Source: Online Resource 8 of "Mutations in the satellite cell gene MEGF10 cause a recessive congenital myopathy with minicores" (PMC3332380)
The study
The authors look for the genetic basis of an inherited human muscle disease in a small family. They then use antisense splice-blocking morpholinos against the zebrafish gene megf10 to test what reducing it does to body shape, swimming and muscle.

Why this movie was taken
It is one of a set of movies comparing uninjected wild-type fish, fish injected with a standard control morpholino (COMO), and fish injected with one of four anti-megf10 morpholinos. This one is of the COMO group, at 4 days post-fertilization; the COMO dose is not stated for this movie. Fish are touched and their response is filmed. Single greyscale transmitted-light view, no fluorescent marker. The file has 162 frames (about 100 distinct), 352 by 288 pixels. Frame interval, playback speed and scale are not given; a tiny label at the lower left is not readable. The paper does not identify the specks and smudges in the field.

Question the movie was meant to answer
What do the body and tail of control-injected fish look like, and how, if at all, do the fish move when touched?

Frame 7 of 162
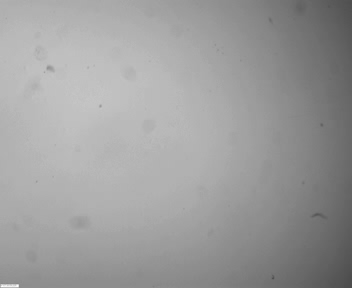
The system is a 4-day-old zebrafish larva and the circuit that turns a touch into an escape. From other work, trigeminal neurons in the head and Rohon-Beard and dorsal root ganglion neurons in the trunk sense touch and drive hindbrain reticulospinal cells, including the Mauthner neurons. Those recruit spinal motor neurons, whose acetylcholine release makes the fast fibres of one flank's chevron-shaped myotomes contract together. The body bends sharply around the notochord, then alternating contractions travel tailward and push the larva away.

Megf10 is a transmembrane protein that, in mouse, acts in muscle satellite cells, favouring proliferation over premature differentiation, so losing it could leave muscle poorly built or weak. The control morpholino is not meant to block megf10 splicing; these fish test whether injection alone harms body shape or swimming. If it does not, a straight trunk and tail and a brisk escape are expected.

No larva can be recognised in the field yet: nothing shows an eye, yolk or segmented trunk, and the few specks and the small curved sliver lack any fish anatomy. The larva is probably outside the view, so its posture and its response to touch cannot be judged from this frame.

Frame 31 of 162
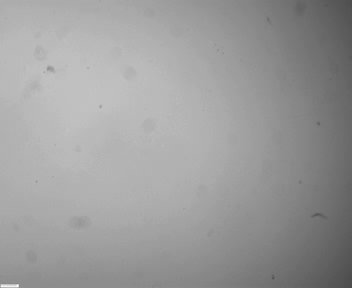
The control larva still has not entered the view, so the touch-escape circuit and the myotomes it drives cannot be judged over this interval. No eye, yolk or segmented trunk appears, and the curved sliver keeps the same bend and place throughout, as inert material would; nothing suggests it is a living fish.

A few of the small particles drift slowly by a short distance while most others stay put, so they are probably suspended in gently moving water. That movement could come from convection, handling of the dish or a fish outside the field, and the frames cannot separate these. The drift is slow and smooth, with no sudden displacement like the wake of a larva's tail beat nearby. The empty field is not evidence of immobility or weak muscle, because no fish is seen being touched.

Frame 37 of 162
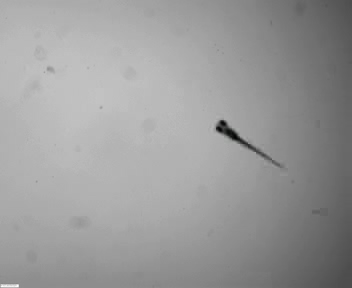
A control-morpholino larva is now in view, and its body axis looks normal: head, trunk and tail lie in one straight line. It is seen from above or below, with two symmetrical eyes dark with melanin, a dense region behind the head where the yolk, gut and perhaps swim bladder lie under pigment, and a tail tapering evenly without kink or curl. Such straightness suggests a sound notochord and balanced myotomes on both flanks, so injection alone has not visibly deformed this fish.

The larva was absent in the recorded moment just before, so it probably swam in quickly. Its arrival seems to have stirred the water behind it: the curved sliver, about half a body length behind the tail tip, is shifted and lies flatter than before, while particles far ahead of the head keep their places. That fits forward, tail-driven entry from the tail side, and makes a cut in the recording less likely, though not excluded. No tail bend or touching probe is seen, so whether this was a touch-evoked escape is open, and the straight posture could mean gliding between strokes or rest.

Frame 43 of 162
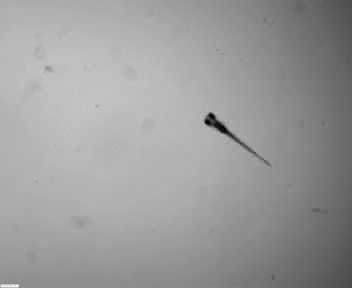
The control larva remains straight and shifts forward by roughly a sixth of its body length between two recorded moments, turning its axis three or four degrees. No tail bend accompanies it, so no myotome contraction is caught. The larva may be coasting on momentum from an earlier stroke, making a small swim too brief to be sampled, or sculling with its pectoral fins, which cannot be resolved here.

Suspended particles shift in the same direction, but unevenly. Two behind the tail move forward about as far as the fish, while those well ahead of its head move only a third as far or less. Water drawn along behind a swimming larva would look like this, but a local current carrying both fish and particles cannot be excluded. The stillness before the step is one recorded moment held over several frames, so neither rest nor speed can be measured.

No probe touches the fish and no sharp escape bend appears, so its touch response remains untested. The trunk and tail stay straight after moving, which supports a normal body axis.

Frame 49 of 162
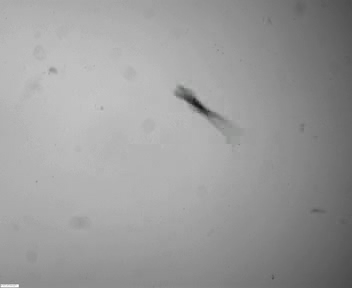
The control larva now swims by driving its tail from side to side. Straight in the preceding recorded moment, it has advanced about half a body length roughly along its own axis. Its tail smears into a fan that widens from just behind the yolk and gut region, and the head blurs too, as if recoiling against the tail. The body therefore took several angles during one exposure, or within blended frames. The likely cause is alternating contraction of left and right myotomes, timed by spinal circuits, with the flexible notochord turning shortening into bending.

This is the first clear sign that the trunk muscle works, and it makes passive drift a poor explanation: nearby particles shift far less, and mostly not in the fish's direction. Beat frequency and force cannot be measured. No probe is visible and no sharp initial C-bend is caught, so the bout could be touch-evoked or spontaneous. The nearly unchanged heading suggests forward swimming rather than a large turn.

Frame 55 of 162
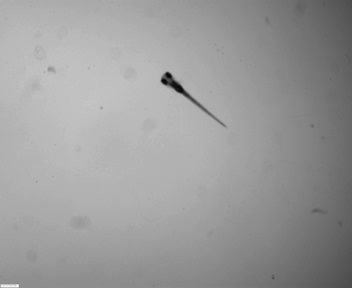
The control larva has stopped beating its tail, or is caught between strokes, and its body has returned to a straight line. The swimming posture is one recorded moment that persists, so its duration is not a measure of the bout. As it becomes clearer, the tail resolves into two arms that diverge from a narrow waist behind the gut, with outward-curving tips. A tail swinging to both sides and lingering at each turn would leave this pattern, strengthening the case for left-right alternation of myotome contraction.

The larva then appears about a fifth of a body length farther forward on almost the same heading, sharp-eyed and unbent. In other work, larvae swim in short bouts followed by glides; this fits, with myotomes relaxing and the notochord's elasticity probably helping to straighten the trunk. Some particles behind the fish shift backward, perhaps in its wake. Still no touch is visible, so the trigger remains unknown.

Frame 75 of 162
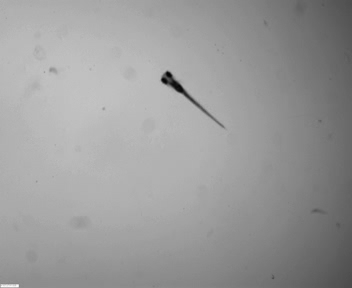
The control larva is now resting between bouts. Its head stays almost in place and its trunk and tail remain straight, with no lateral bend, so the fast myotome fibres are probably quiet and the spinal swimming circuit is not driving a rhythm. Suspended particles keep drifting smoothly while the fish stays put, so time is passing and this is a real pause rather than repeated frames. The lack of further advance also means any glide has ended; in other work, water drag stops larvae this small soon after the tail stops.

The body axis turns by only about two degrees, gradually and without bending. Residual flow probably turns it, since particles drift in differing directions, as in slow eddies, although small pectoral fin movements cannot be excluded. Both eyes remain visible side by side, so the larva is not rolling onto its side, consistent with working balance control. No touch is seen, so this stillness is not a failed response.

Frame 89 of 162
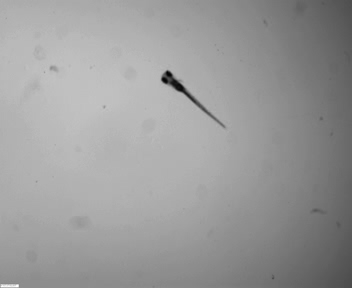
The control larva continues its pause, but one pectoral fin now seems to stand out from its flank. A thin, short projection just behind the head, barely visible in one recorded moment, is clear in the next, while the trunk and tail remain straight and the head hardly moves. The fin's own abductor muscle is probably holding it away from the body. That muscle is separate from the myotomes, so a fin can move while the swimming rhythm is silent; in other work, larval fins sometimes beat without the body axis, though this is uncommon (PMC4097112). A slight roll of the body or passive lifting by the current could also expose it, and no beating is seen here. In other larvae, pectoral fins stir water over the skin, where much of the oxygen is taken up at this age (PMC4097112); whether this one does so is a guess.

Particles still drift slowly past, so the rest is real. No touch is visible, so the escape response remains untested.

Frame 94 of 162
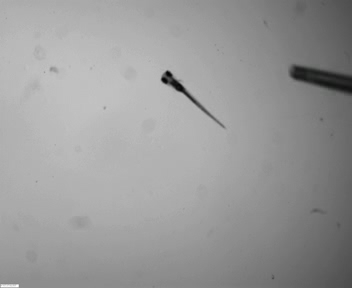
The control larva stays at rest as the touching tool arrives, so its escape circuit has not fired. A thick, dark, out-of-focus rod, probably the probe or a pipette tip, now lies on the tail side, about a body length from the tail tip. Neither trunk nor tail bends, the head keeps its place and the pectoral fin still seems to stand out.

No contact has been made, so the skin's touch neurons should not have been stimulated, and the stillness says nothing about muscle weakness. In other work, larvae of this age can also sense water movement with lateral-line hair cells, and vision or sound can trigger escapes. Here any such cues were probably too weak: the suspended particles barely shift as the rod appears, suggesting little disturbance reached the fish. The larva thus enters the test from a straight, resting posture, so a sharp bend at contact could be linked to touch.

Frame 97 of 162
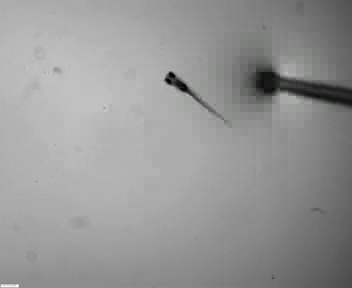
The control larva is probably carried passively by water and still has not fired its escape circuit. The tool's tip now seems to meet the water surface: a dark halo spreads around it, as a meniscus bending light would look. At the same step the larva slides tail-first toward the tip by about a twentieth of its length, turning two or three degrees. A particle ahead of its head shifts by a similar amount in the same direction, and another near the tool also moves tipward. Water drawn to the tip by wetting, or by suction if it is a pipette, explains this better than muscle, since no tail bend appears.

The tip remains well short of the tail, so touch neurons should not have been stimulated. In other work, lateral-line hair cells respond to water moving relative to the skin; a larva carried with the flow would feel little. The pectoral fin is no longer distinguishable, but compression prevents saying it folded.

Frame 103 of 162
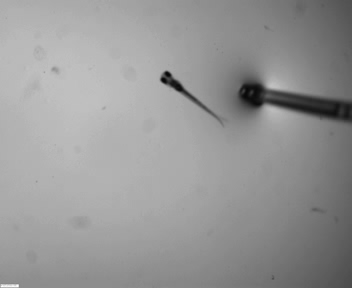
The control larva probably makes a small tail beat as the tool closes in, before any visible contact. The last part of its tail splits into two diverging arms while the trunk stays straight. A single tail end swinging to both sides within one exposure, or in blended frames, would look like this. It resembles the earlier swimming stroke, but is confined nearer the tip, suggesting weaker or more caudal myotome contraction. A slight roll that shows the tail fin obliquely is another possibility.

The larva also advances about a twentieth of its length on the same heading, but this is no sign of thrust: particles ahead of it move the same way, two of them just as far. The advancing tool probably pushes the water back, undoing the earlier slide toward the tip.

The tool's tip is still about a third of a body length from the tail, so direct activation of touch neurons is unlikely. Lateral-line hair cells could have triggered the beat; in other work, larvae burst away from a suction source using those on the tail (PMC3343021). It may also be spontaneous. No C-bend is seen, so this is not yet a touch-evoked escape.

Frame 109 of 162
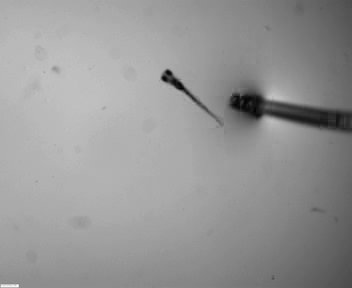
The control larva has not escaped even though the tool is nearer, and its small tail movement has not grown into a swimming bout. The two diverging arms at the tail end are replaced by a single, nearly straight tail. The caudal myotomes have therefore probably relaxed, or the tail is caught between strokes. The head hardly advances, and the body turns only about three degrees without bending, which residual water flow or a last weak stroke could produce. A faint projection behind the head suggests the pectoral fin is held out again, as it was during the earlier rest.

The tool's tip now lies about a quarter of a body length from the tail, with no visible contact, so the skin's touch neurons have probably still not been stimulated. Any lateral-line input from the moving tool has apparently stayed below the threshold for a Mauthner-driven escape, since no C-bend appears. The lack of a large response still says nothing about muscle weakness.

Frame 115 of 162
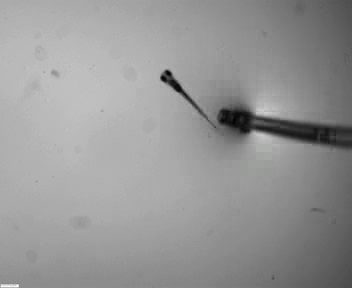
The control larva still has not launched an escape, although the tool is now almost at its tail. It stays straight with a single sharp tail end, so the caudal myotomes are probably quiet. As the tool comes closer, its body turns about five degrees: the tail tip swings away from the tool while the head barely moves.

Water pushed by the tool is the likeliest cause: several suspended particles shift in roughly the tool's direction, even well ahead of the fish, and no bend travels along the trunk. A weak tail stroke or a light nudge between sampled moments cannot be excluded.

The gap is now about a tenth of a body length, but the blurred tool may lie above the fish, so contact cannot be confirmed. Without a C-bend, there is no sign that the Mauthner cells have fired. The tail's lateral-line hair cells probably feel the flow, apparently too weakly to trigger escape.

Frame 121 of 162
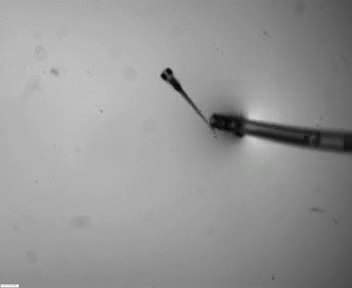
The control larva may now receive its first touch, but no escape is visible yet. The tool has advanced onto the tail, and the body has turned another three degrees. The head barely moves and the trunk and tail stay straight, so the larva pivots almost as a rigid rod, its tail carried the way the tool is pushing. A push from the tool, or water displaced ahead of it, explains this better than myotome contraction.

The tool's edge meets the tail just in front of its end, and the last short piece shows, blurred, beyond the tip. If the tip is pressing there, Rohon-Beard or dorsal root ganglion endings in the skin should be firing. Overlap seen from above does not prove contact, however, because the tool could lie above the fish, and a small local flick could be missed. In other work, escapes begin within milliseconds to tens of milliseconds of touch. With the frame interval unknown, this single moment cannot show a failed response.

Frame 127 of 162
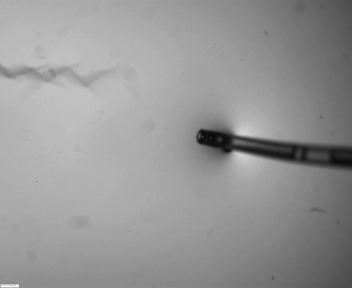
The control larva has now escaped: it turns and swims out of the field, the strong response expected when the touch circuit and trunk muscle work. Straight, with the tool against its tail in the preceding recorded moment, it is gone in the next. The exposure leaves its path as a faint zigzag, about one and a half body lengths long within the field, leading away from the tool. Its two to three left-right cycles, each advancing the fish by roughly half a body length, indicate that left and right myotomes contract alternately and forcefully under spinal rhythm.

The path starts ahead of the resting place and lies some 45 to 50 degrees off the resting axis, so a turn came first, probably an unsampled C-bend driven by Mauthner or related cells. The turn is away from the flank the tool approached. In other work, young larvae touched on the trunk also turn away from the touched side, and stimuli from behind cause smaller turns than those at the head (PMC4904276). The tool also moved in this step, making touch the likeliest trigger, though water displacement sensed by the lateral line remains possible. This vigour argues against weakness from control injection, although latency and speed cannot be measured.

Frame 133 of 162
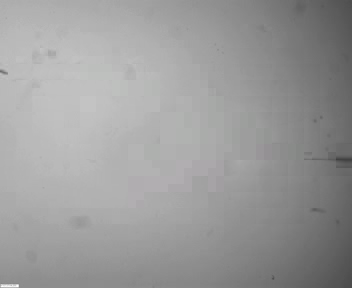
The control larva has completed its escape from the field and does not turn back while the tool is withdrawn. The zigzag persists unchanged for a few frames, then is gone, as expected if it recorded one moment of fast swimming; its persistence is repeated frames, so the bout's duration remains unknown.

A short, dark, slightly oblique streak now lies at the edge of the field where the path left it. It is darker than the smeared path, so it may be the tail of a larva that has slowed or stopped just outside, its myotomes relaxing after the burst. It also ends at a compression block edge and could be leftover image, so I would not rely on it.

A particle lying on the fish's path has been thrown aside by about a fifth of a body length, probably in the wake of the tail strokes, since the nearby tool-free water was otherwise almost still. Particles nearer the tool shift less, perhaps as it is withdrawn. The brisk departure still supports working sensory, spinal and muscle function after control injection, but endurance and recovery cannot be judged.

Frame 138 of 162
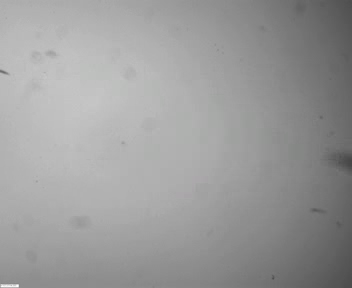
The control larva has probably ended its escape and now lies just outside the field, with only its tail tip still in view. The dark streak where its path left the field becomes sharper, as a slim taper pointing back inside, as the tail of a fish heading outward would. Its gain in detail while the surrounding picture clears favours a real object over leftover image, although a fish cannot be confirmed without seeing the trunk or eyes.

No new moment is recorded over this interval: the same image is held and only becomes clearer. The streak's fixed place is therefore no evidence that the fish is at rest, and the unmoving particles and tool say nothing either. The tip's sharp outline does suggest it was not beating fast during that exposure, as a swimming tail earlier smeared into a fan. In other work, escapes are brief bursts followed by rest, so spinal rhythm that has stopped and myotomes that have relaxed would be a normal ending, but that is a guess here.

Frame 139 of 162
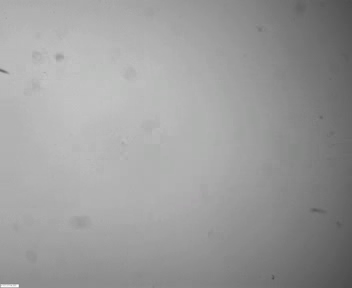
The control larva, if the streak at the field's edge is its tail tip, stays at rest after its escape while the tool is withdrawn completely. The slim taper keeps its angle and shifts hardly at all, so no tail stroke is visible and the spinal swimming rhythm is probably silent, with the myotomes relaxed.

A nearby particle moves inward by about the length of the visible tail piece, and a few other specks shift or disappear. Time has therefore passed, which makes this a real pause rather than only repeated frames. The tail does not follow that drift, so the larva may lie at another depth or on the bottom, where the flow is weaker.

Any water movement from the departing tool evidently did not trigger another visible bout. In other work, larvae often pause after an escape, so this stillness is no sign of fatigue or weak muscle, and no second touch has tested it.

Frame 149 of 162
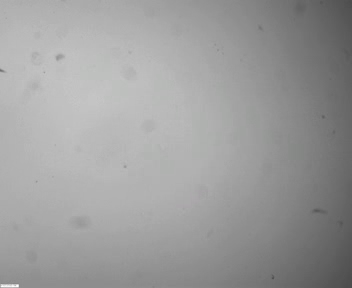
The control larva remains at rest after its escape, slipping only slightly farther out of the field. What I take to be its tail tip stays slender and unbent, then retracts along its own axis by about a third of the visible piece. With no sideways swing at the tip, the spinal swimming rhythm is probably still silent and the myotomes relaxed. Slow water flow or gentle pectoral fin sculling could move the body this little; a weak stroke between sampled moments cannot be excluded.

A suspended particle drifts farther in the same step, mostly across the tail's axis, while specks close to the tail stay put. Time is therefore passing, and the tail's separate shift shows it is a free object, further weakening the leftover-image explanation. It does not prove active movement. The tool has not returned, so the quiet is untested rest, not a failed response, and gives no evidence of fatigue or weakness.

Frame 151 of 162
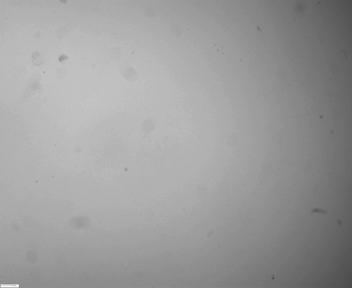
The control larva has now left the field entirely, with the last piece of what I took to be its tail tip gone from the edge. It needed to move outward only by the length of that small piece, continuing its earlier slip. The nearest large suspended particle drifts inward over the same interval, so local flow does not easily explain the exit. A weak tail stroke or gentle pectoral fin sculling is therefore somewhat more likely than passive drift, although water at the fish's own depth may move differently. No sideways swing or smeared stroke is caught, so renewed myotome contraction is a guess. The picture is freshly redrawn here, but the streak had already shifted and shortened before that, so leftover image is an unlikely explanation for it.

The tool is absent, so any such movement would be spontaneous rather than touch-evoked. The exit adds nothing about strength or endurance; the evidence for working muscle remains the earlier swimming and vigorous escape.

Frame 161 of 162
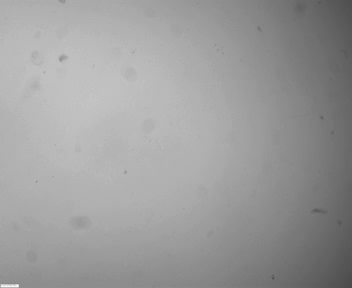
The control larva stays out of the field to the end, so its muscles and touch circuit cannot be judged over this interval. One suspended particle near the middle of the field drifts a short way and a few others creep even less, so time is passing in nearly still water. No sudden displacement suggests a tail beat close by, but a fish resting or swimming farther off would leave the same picture. The tool is also absent, so no second touch tests whether the escape can be repeated.

The movie's evidence therefore rests on one visible fish: a straight trunk and tail, left-right swimming, and a vigorous departure when the tool reached its tail. That fits working sensory neurons, spinal rhythm and myotomes after control injection. Contact itself was never proven, and any effect of losing Megf10 can only be judged against the knockdown fish.

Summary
In a 4-day zebrafish larva, touch neurons in the skin excite hindbrain and spinal circuits, whose motor neurons contract left and right myotomes alternately around the notochord. Times are frame numbers, because the frame interval is unknown. A new image appears only every sixth frame, so the movie samples about 26 moments and fast bends fall between them.

No fish is visible until frame 37, when a control-morpholino larva appears, straight from head to tail. By frame 49 it swims with side-to-side tail strokes before any tool is present, and by frame 55 it is straight again. It then rests through frames 55-94, probably with a pectoral fin held out near the end, while particles drift past.

The tool appears at frame 91. Water probably carries the larva slightly toward it (97) and back (103), when its tail end also seems to beat, and it pivots passively as the tool closes in (115-121). By frame 127 it has left along a zigzag path, most likely after touch, while a particle on its path is thrown aside (133). A probable tail tip stays at the field's edge until about frame 149 and is gone by 151. The field is then empty of fish to the end.

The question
The movie answers partly. Body shape is clear for one control-injected fish: its trunk and tail are straight and evenly tapered, without kink or curl (frames 37, 55 and 75). The forked tail at frame 103 is best read as movement, since a single straight tail returns by 109.

The fish swims with left-right strokes (49) and leaves vigorously when the tool reaches its tail (121-127), turning some 45-50 degrees from its resting axis, away from the flank the tool approached. Contact, the initial bend, latency and speed are not resolved, so "touch-evoked" is likely but unproven. The uninjected fish filmed in the same set behaves alike: its straight tail is pushed aside by the tool, then it is gone by the next image. One fish and one response cannot represent the group or show what losing Megf10 does.

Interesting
1. The larva swims before the tool appears (frame 49), so its spinal rhythm may also run without touch. I am confident of the swimming but not that it was spontaneous, because an earlier touch outside the view is possible. Long undisturbed recordings could compare bout rates in control and knockdown fish, separating motor drive from touch sensing.

2. A small stroke confined to the tail end seems to occur before visible contact (frame 103), just after water was drawn toward the tool, yet no escape follows. In other work, larvae burst away from suction using lateral-line organs on the tail (PMC3343021), so weaker flow might evoke a graded response below the escape threshold. My confidence is low: the fork is the only sign, since the fish's small advance is shared by the particles, and a slight roll could also show the tail fin. Calibrated water pulses with high-speed imaging, before and after hair-cell ablation with neomycin, would test it.

3. A pectoral fin seems to stay out while the trunk rests (frames 85-94), suggesting that fin and trunk muscle are controlled separately. Confidence is low to moderate, because a slight roll could expose the fin. Higher magnification with fin motor-neuron calcium imaging could decide, and knockdown fish could show whether fin muscle is affected too.

